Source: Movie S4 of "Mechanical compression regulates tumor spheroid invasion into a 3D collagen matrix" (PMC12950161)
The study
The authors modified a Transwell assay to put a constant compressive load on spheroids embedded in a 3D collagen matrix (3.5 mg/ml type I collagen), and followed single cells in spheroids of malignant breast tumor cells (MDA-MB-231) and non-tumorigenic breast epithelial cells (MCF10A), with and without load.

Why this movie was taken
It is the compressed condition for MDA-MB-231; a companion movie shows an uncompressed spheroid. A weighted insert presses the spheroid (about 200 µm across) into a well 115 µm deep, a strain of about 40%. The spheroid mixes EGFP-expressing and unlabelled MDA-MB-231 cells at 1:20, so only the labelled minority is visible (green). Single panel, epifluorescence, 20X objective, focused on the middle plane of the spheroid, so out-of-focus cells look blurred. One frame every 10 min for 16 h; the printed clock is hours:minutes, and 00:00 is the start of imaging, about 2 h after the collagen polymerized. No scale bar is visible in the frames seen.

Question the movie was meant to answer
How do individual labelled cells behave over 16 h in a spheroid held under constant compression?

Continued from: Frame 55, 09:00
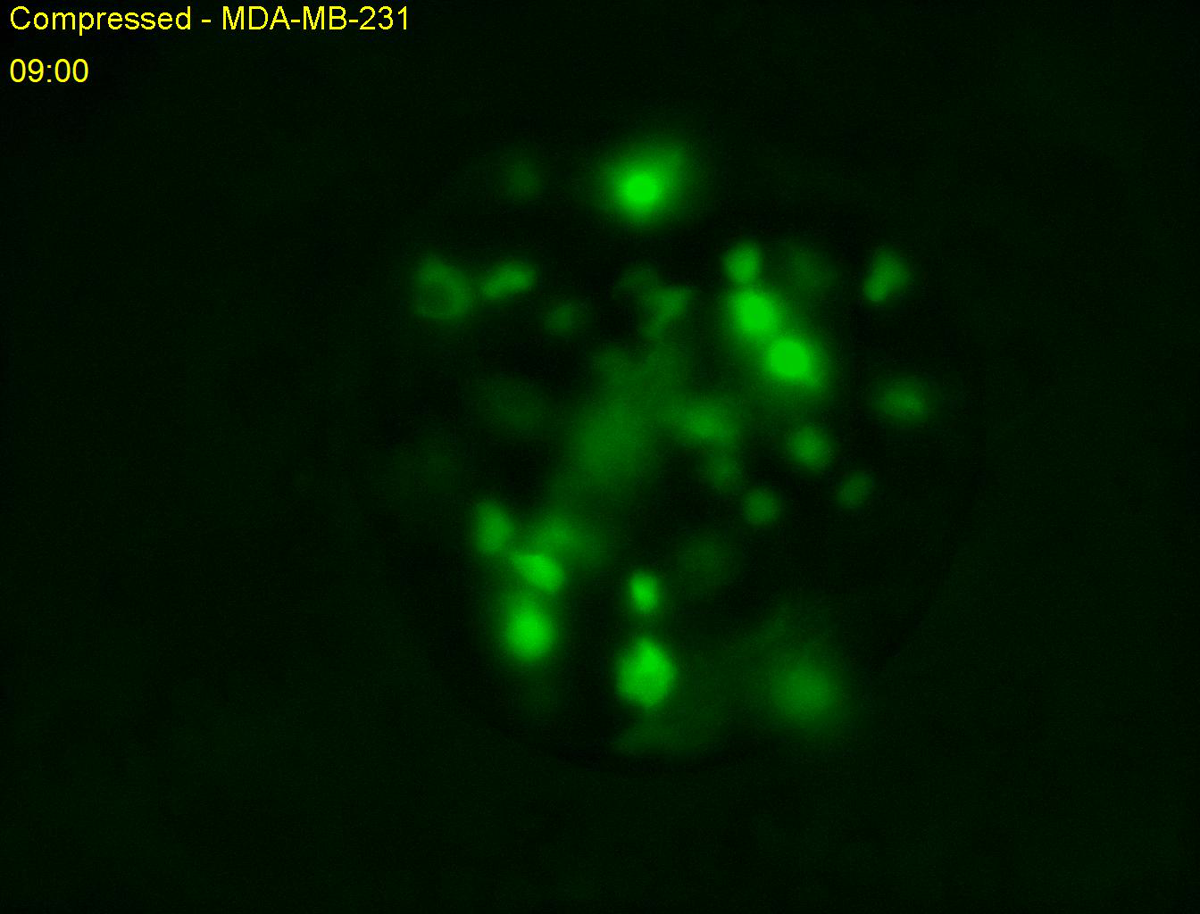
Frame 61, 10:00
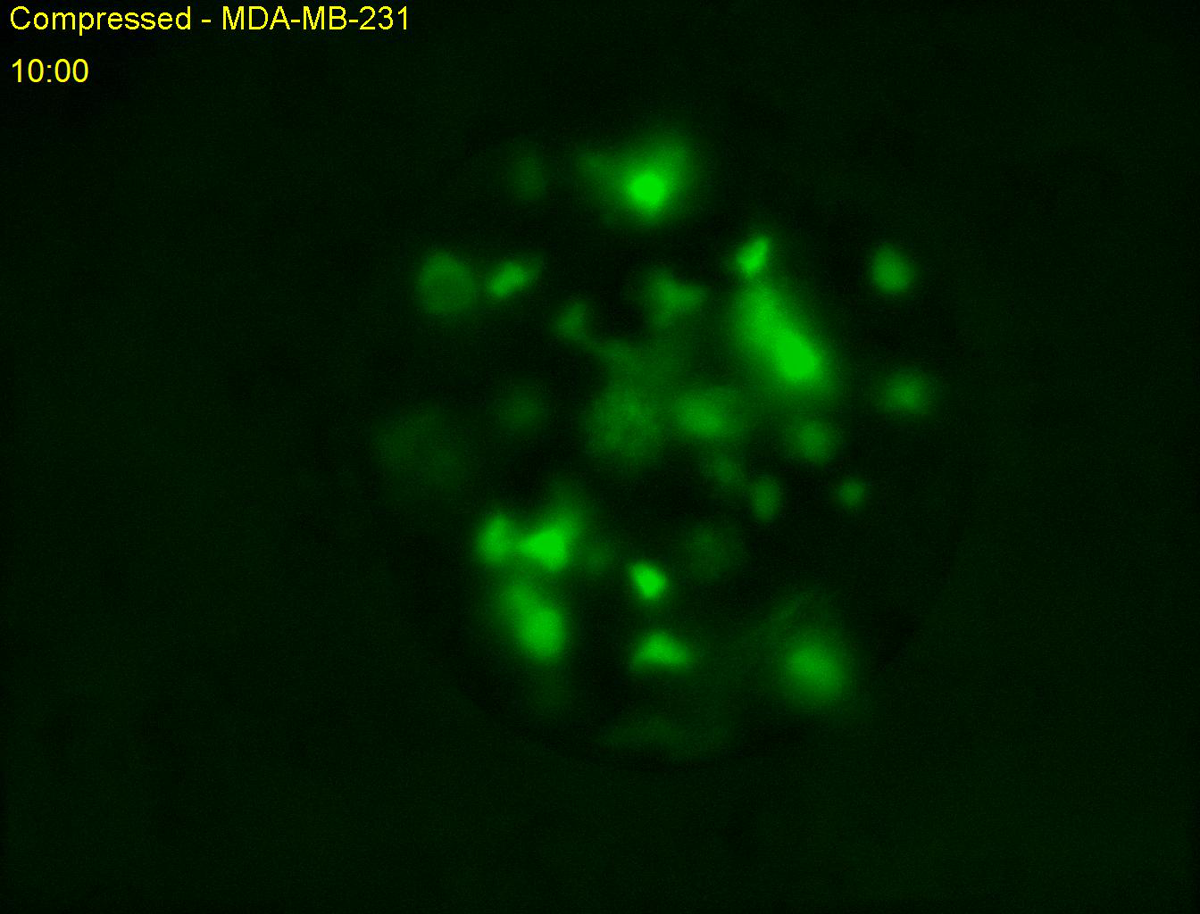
Labelled cells inside the loaded spheroid stay mechanically active, none clearly follows the invader into the collagen, and one cell near the rim may be breaking down. The lumpy cell hooks into a crescent at 09:20; by 09:30 its rimward part is gone and only its inward end remains, spreading sideways as a flat wedge by 10:00. About 45% of the local EGFP signal is lost in that single 10-minute step, without a blurred halo and while other cells hold steady. A slide out of focus would spread the light rather than remove it, so EGFP has probably leaked out, from a dying fragment or from one of two overlapping cells; contraction alone would not do this.

In the clump, a cell forms a triangle whose narrow tip points at its rounded neighbour, and that neighbour narrows beside it. A blurred cell at the far rim fans out sideways, perhaps testing the boundary.

The two rounded bodies in the bright chain blend again, which weakens the case for division but does not exclude it. The ringed cell's dark centre fills in, so the ring was temporary: a vacuole closing, an enclosed neighbour moving away or a depth shift could each explain it.

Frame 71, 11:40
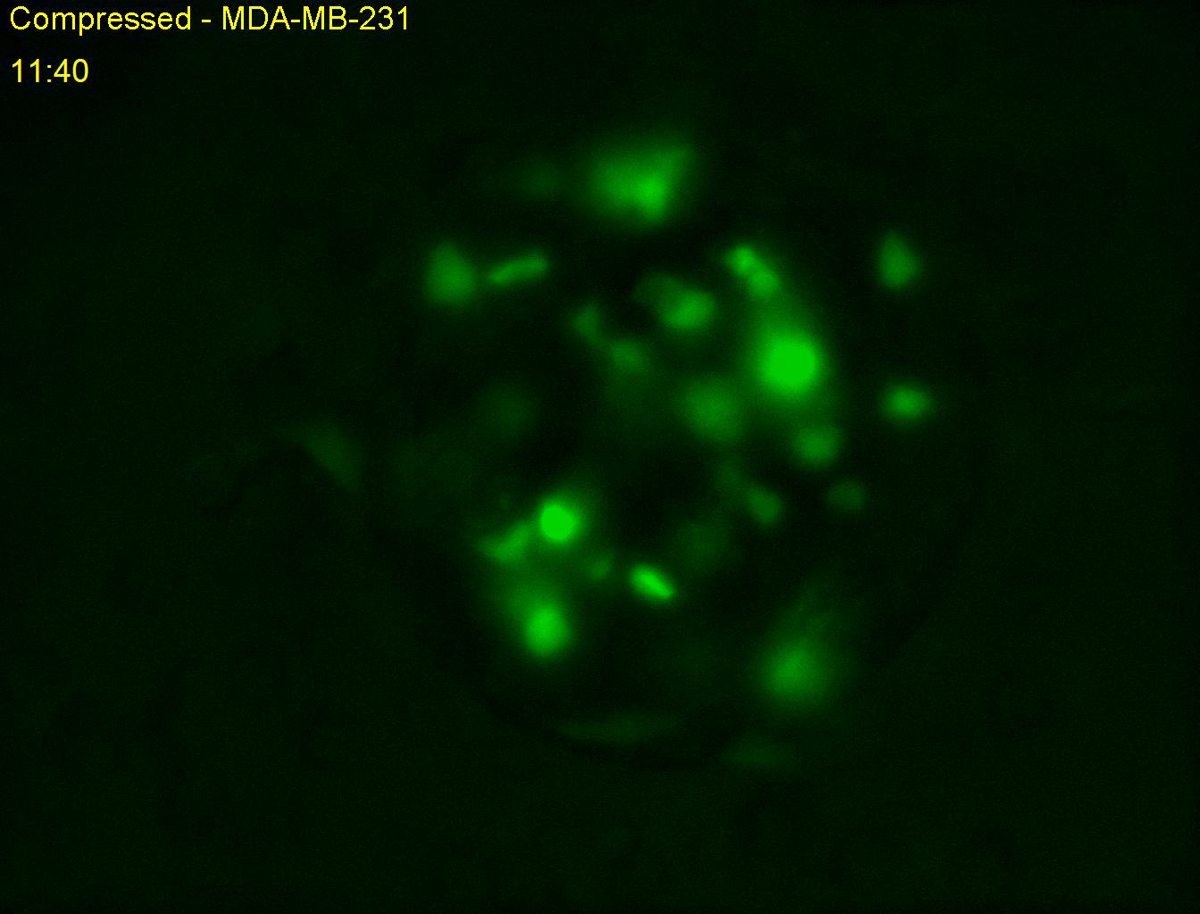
Two more labelled cells now cross the border, so the first escape was not unique. At one part of the rim, the rimward lobe of a diffuse patch condenses into a small body that straddles the border by 10:30; the rest of the patch stays behind, so it is probably another cell. The body creeps outward, then lengthens outside by 11:40, with a thin process pointing away. This slow exit followed by elongation fits protrusion and traction on collagen. At another part of the rim, a blurred mass resolves into two bodies: one stays flattened just inside the border, while the other slides outward along it and has most of its area outside by 11:40.

The flat wedge near that rim loses nearly all its signal between 10:00 and 10:10 and its last trace by 10:20. Following the earlier sudden loss, with no blurred halo, this fits membrane rupture and EGFP leakage better than a depth shift; the cause of death, load or otherwise, is not shown.

In the clump, the triangular cell rounds by 10:20 and stays round, while its neighbour elongates. The main bright-chain mass also gathers into a round body. Both could be contracting or entering mitosis; neither visibly divides.

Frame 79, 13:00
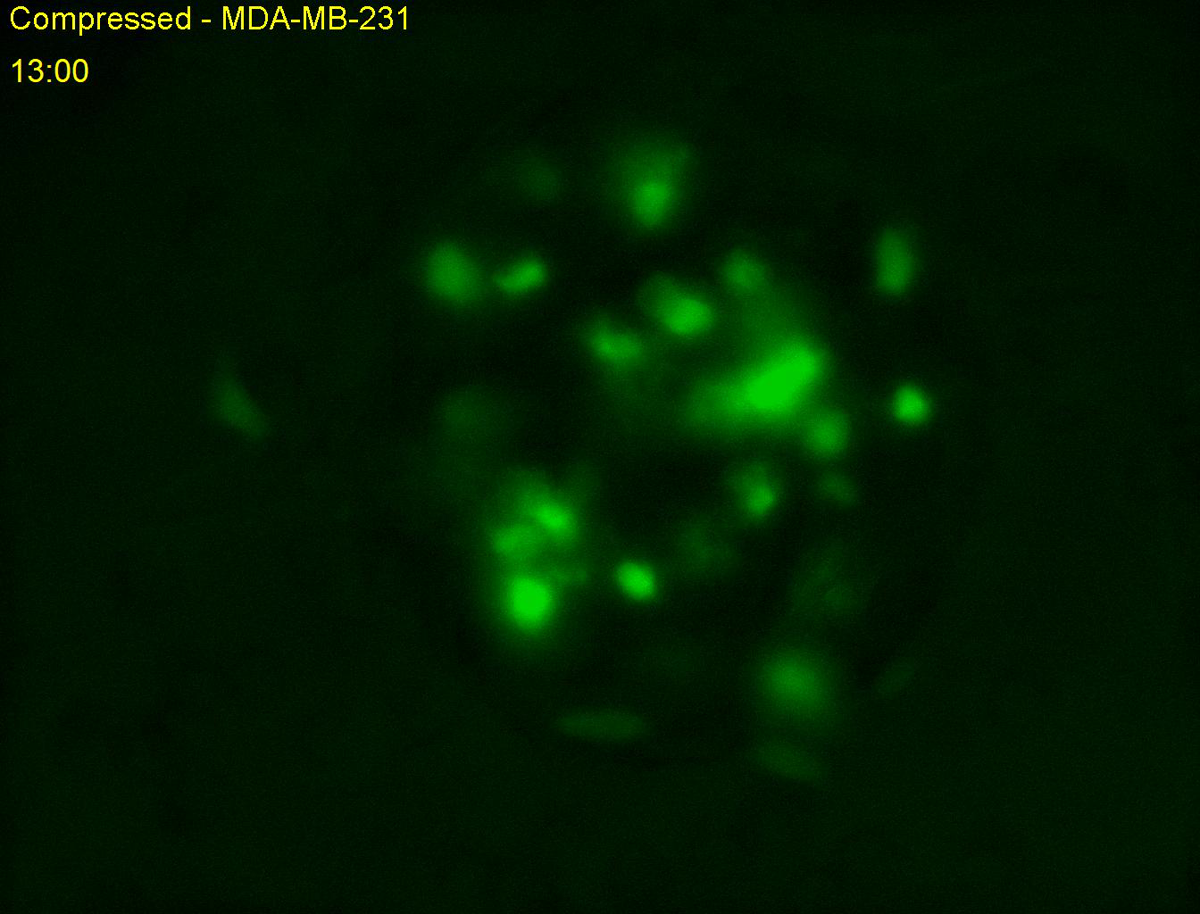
A rounded cell in the clump may now be dividing under load. After staying round for about 90 minutes, it elongates from 12:00 and by 12:30 shows two bodies joined by a narrow waist. Prolonged rounding, quick elongation and pinching fit mitosis and cytokinesis, which would mean its cortex could still round up against crowded neighbours. But the waist is clear for only one frame, and then one body dims and loses shape while the other stays bright, so a lobe filled and withdrawn, or an overlapping neighbour, remains possible; EGFP does not show chromosomes.

The round body in the bright chain, also a candidate for mitosis, elongates but shows no cleavage. By 12:50 it tilts and merges with its dimmer neighbour's signal into an inward-tapering mass, so repolarization or overlap seems likelier.

The second escaped cell is clearly migrating through collagen. It stretches into a thin outward spindle by 12:30, gathers at its outer end by 12:50, then re-extends more parallel to the border, repeating the first invader's protrusion-contraction cycle while changing heading. The third, sliding along another part of the rim, lies wholly outside the border by 13:00 but still hugs it. Most cells inside keep their neighbours.

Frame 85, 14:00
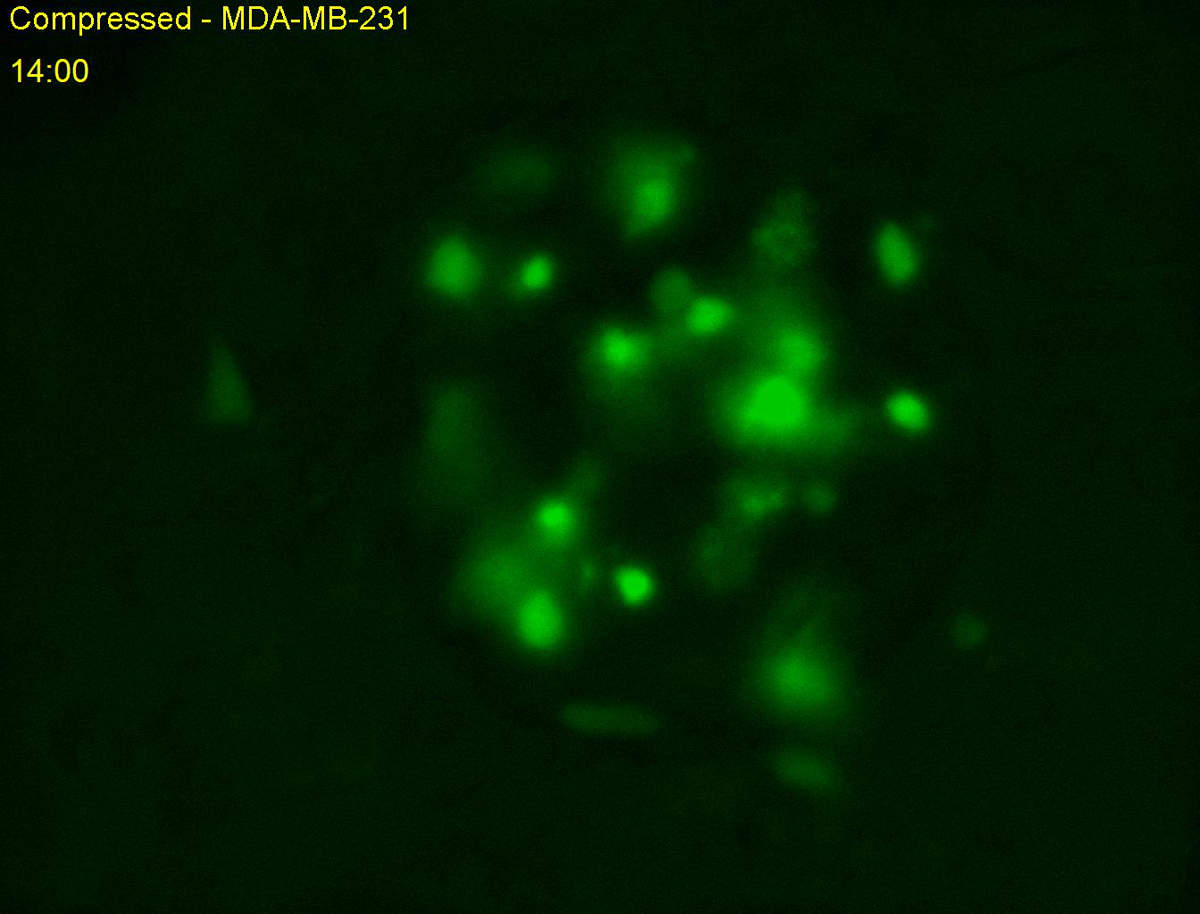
Labelled cells are still contracting, separating and re-polarizing under load, and a fourth cell may now be reaching the collagen. A faint body at the border alternates between a compact form and a thin streak along the rim, then appears by 13:50 as a small round body just outside. If it is one cell, this fits protrusion followed by contraction, though its dimness leaves identity and exit uncertain. The second escaped cell broadens into a wedge, its tip pointing along the border, with little net advance: it is probably re-polarizing. The third moves slightly farther out but stays close against the border.

In the bright chain, the inward taper withdraws by 13:40, and two bodies stand apart again by 13:50. Repeated merging and separation favours overlapping neighbours over division. A cell beyond them moves toward the rim as it dims and turns speckled, perhaps by vacuolation, blebbing or early damage.

In the clump, one lobe soon fades into haze, so the fate of the possible daughters cannot be followed.

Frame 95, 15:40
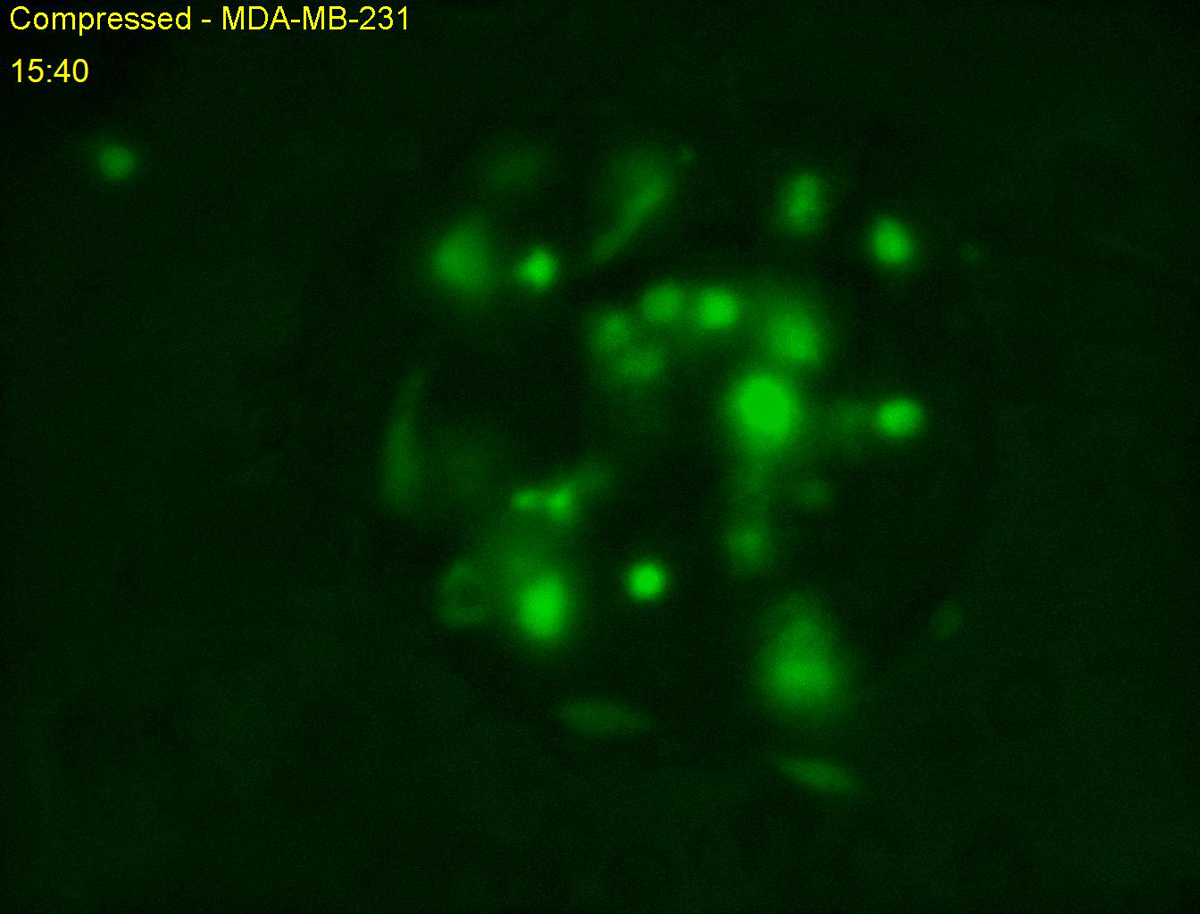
The second invader makes its largest advance yet through collagen, while cells in the loaded spheroid keep reshaping. It turns from along the border by 14:40, thins from a wedge into a long spindle heading obliquely, partly outward and partly still around the spheroid, and is a compact body at the former leading end by 15:40. It covers about 40% of the spheroid's width in 100 min, roughly 0.8 µm/min if that width is near 200 µm, but only about two thirds of that path takes it farther from the spheroid. Protrusion, traction and rear release fit mesenchymal migration; the final rounding could be contraction or early mitosis.

Along the rim it left from, a diffuse cell sharpens into a crescent hugging the border, possibly polarizing against collagen. The doubtful fourth escapee flattens and returns to the border, so its exit remains unproven, whereas the third stays outside.

Inside, one compact central cell becomes two dimmer bodies, one smaller, within about 30 min; division is possible, but so are lobes or overlap. An upper cell extends a long process inward. The speckled cell becomes smoother and more compact, weakening my suggestion of damage.

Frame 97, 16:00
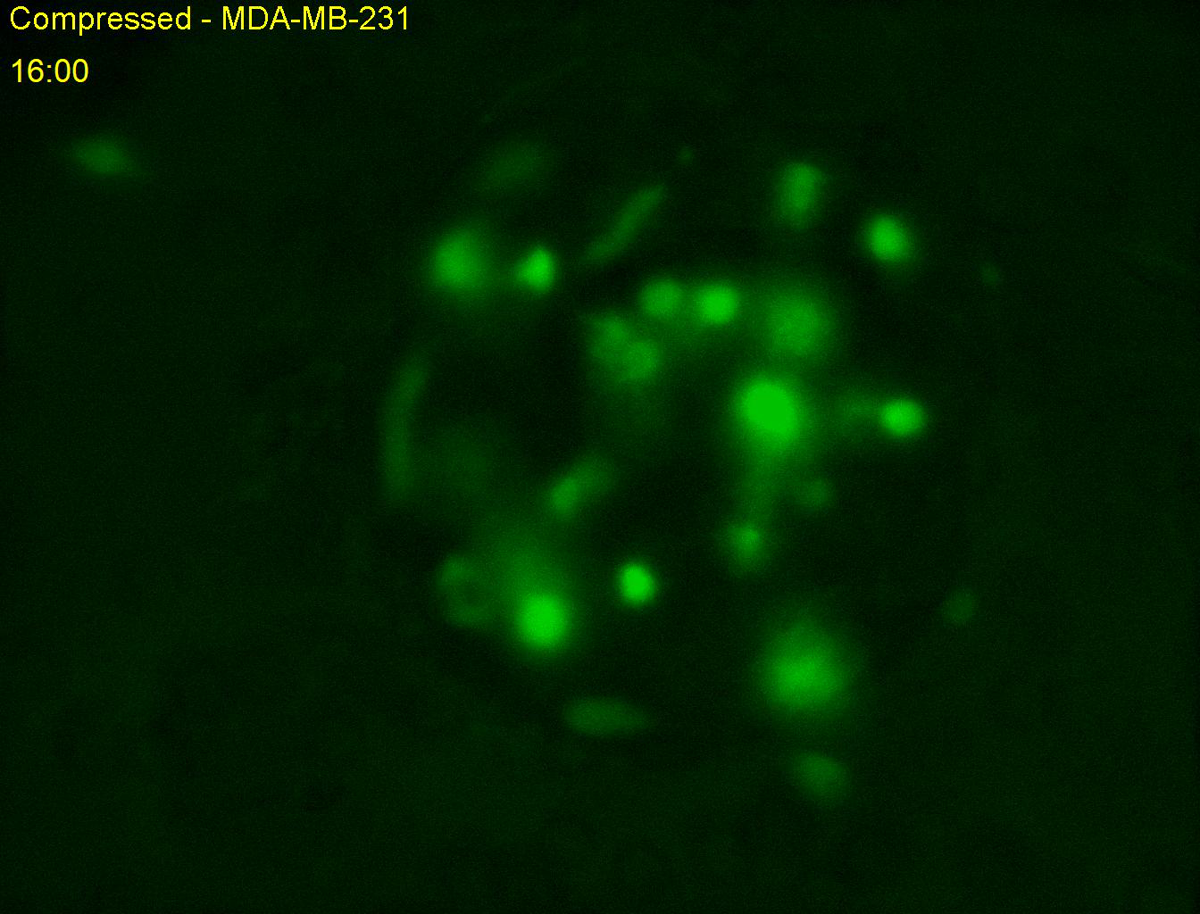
The second invader is re-polarizing in the collagen, so its rounding at 15:40 was probably contraction between migration steps rather than mitosis. It becomes oval by 15:50 and a dimmer spindle by 16:00, its long axis now swung away from its oblique path to point nearly straight away from the spheroid, while its body moves only a few micrometres; which end will lead is not yet clear.

Cells at the rim stay active too. The crescent thins into an even arc just inside the border, fitting spreading against collagen, while the third escapee, still close outside the border, shortens into an oval. Inside, a two-lobed cell loses its smaller bright lobe within ten minutes, probably by retraction. The upper cell with the inward process abruptly loses its broad, blurred part, leaving a slender spindle; contraction, a depth shift or loss of an overlapping neighbour could explain this.

The two central bodies still touch, which does not settle whether they are daughters. Over 16 hours, sustained load left labelled cells able to reshape and move; two clearly invaded and a third crossed the border. Whether load promotes invasion needs the uncompressed comparison.

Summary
MDA-MB-231 cells, weakly adhesive and mesenchymal-like in other work, kept reshaping and moving for 16 h under constant load. Within 10–40 min, labelled cells retracted and re-extended processes, consistent with active actin protrusion and actomyosin contraction. By 01:40 one slid along its partner, and by 03:40 another had moved about one body length toward the rim, process first and body after. Most others kept their neighbours while changing shape. One cell put a protrusion past the border by about 03:30, brought its body out by 05:00, briefly protruded back toward the spheroid around 07:30, and left the field by 08:40. A second emerged from about 10:20, re-polarized along the border around 13:00–14:00, then advanced obliquely outward until 15:40. A third slid out across the border between 10:20 and 13:00 and stayed against it. The first two cells' cycles fit mesenchymal migration, although adhesions, forces and collagen fibres were not resolved. A cell near the rim lost its EGFP in two abrupt steps (09:20–09:30 and 10:00–10:20), probably by rupture. A clump cell may have divided around 12:30. Some apparent changes probably came from movement in depth.

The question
The movie answers it partly. Labelled cells under constant compression stay mechanically active, mostly reshaping locally with intermittent movement; a minority invade. The frames at 00:00 and 01:40 show reshaping and early sliding, those between 01:40 and 03:40 show whole-body movement, and those between 04:30 and 08:40 show the first invasion. The second invader is outside at 13:00 and far from the spheroid at 16:00; the third crossed the border but did not travel on, and a fourth exit remained unproven. One focal plane, blur, label overlap and cells leaving view prevent reliable tracks or speeds for most cells. In the uncompressed companion movie, no labelled cell clearly leaves the spheroid in 16 h, but one spheroid per condition, with few labelled cells at the rim, cannot show that load raises invasion; that needs replicate matched spheroids.

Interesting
Cells at the collagen interface take two orientations: at 16:00 a crescent and a spindle lie flattened just inside the border, while the first two invaders extended outward. Boundary cells may wait, or be confined by circumferential collagen, before turning outward. I am confident of the orientations, not the cause. Collagen reflection imaging with 3D tracking, with and without load, would test this.

Ringed cells appear from about 05:10 to 10:00 and, in the clump, from about 15:20 to the end. The dark centre could be a vacuole, an engulfed or wrapped neighbour, or a focus effect. I am confident of the rings, but have low confidence in any mechanism. Confocal stacks with membrane and nuclear labels in all cells would distinguish these.

A clump cell rounded for about 90 min, then showed a pinched waist at 12:30. Crowded cells may therefore still round up and divide under load; in confined colon-cancer spheroids, rounding persists while some cells arrest in mitosis (PMC3848935). My confidence in the division is low to moderate, because the waist lasted one frame and the two bodies then differed. H2B and membrane reporters would settle it.

The stepwise EGFP loss near the rim looks like cell death, in one cell or two overlapping ones. I am fairly sure the signal was lost rather than blurred, but not why. A membrane-integrity dye, with and without load, would test whether compression kills cells.

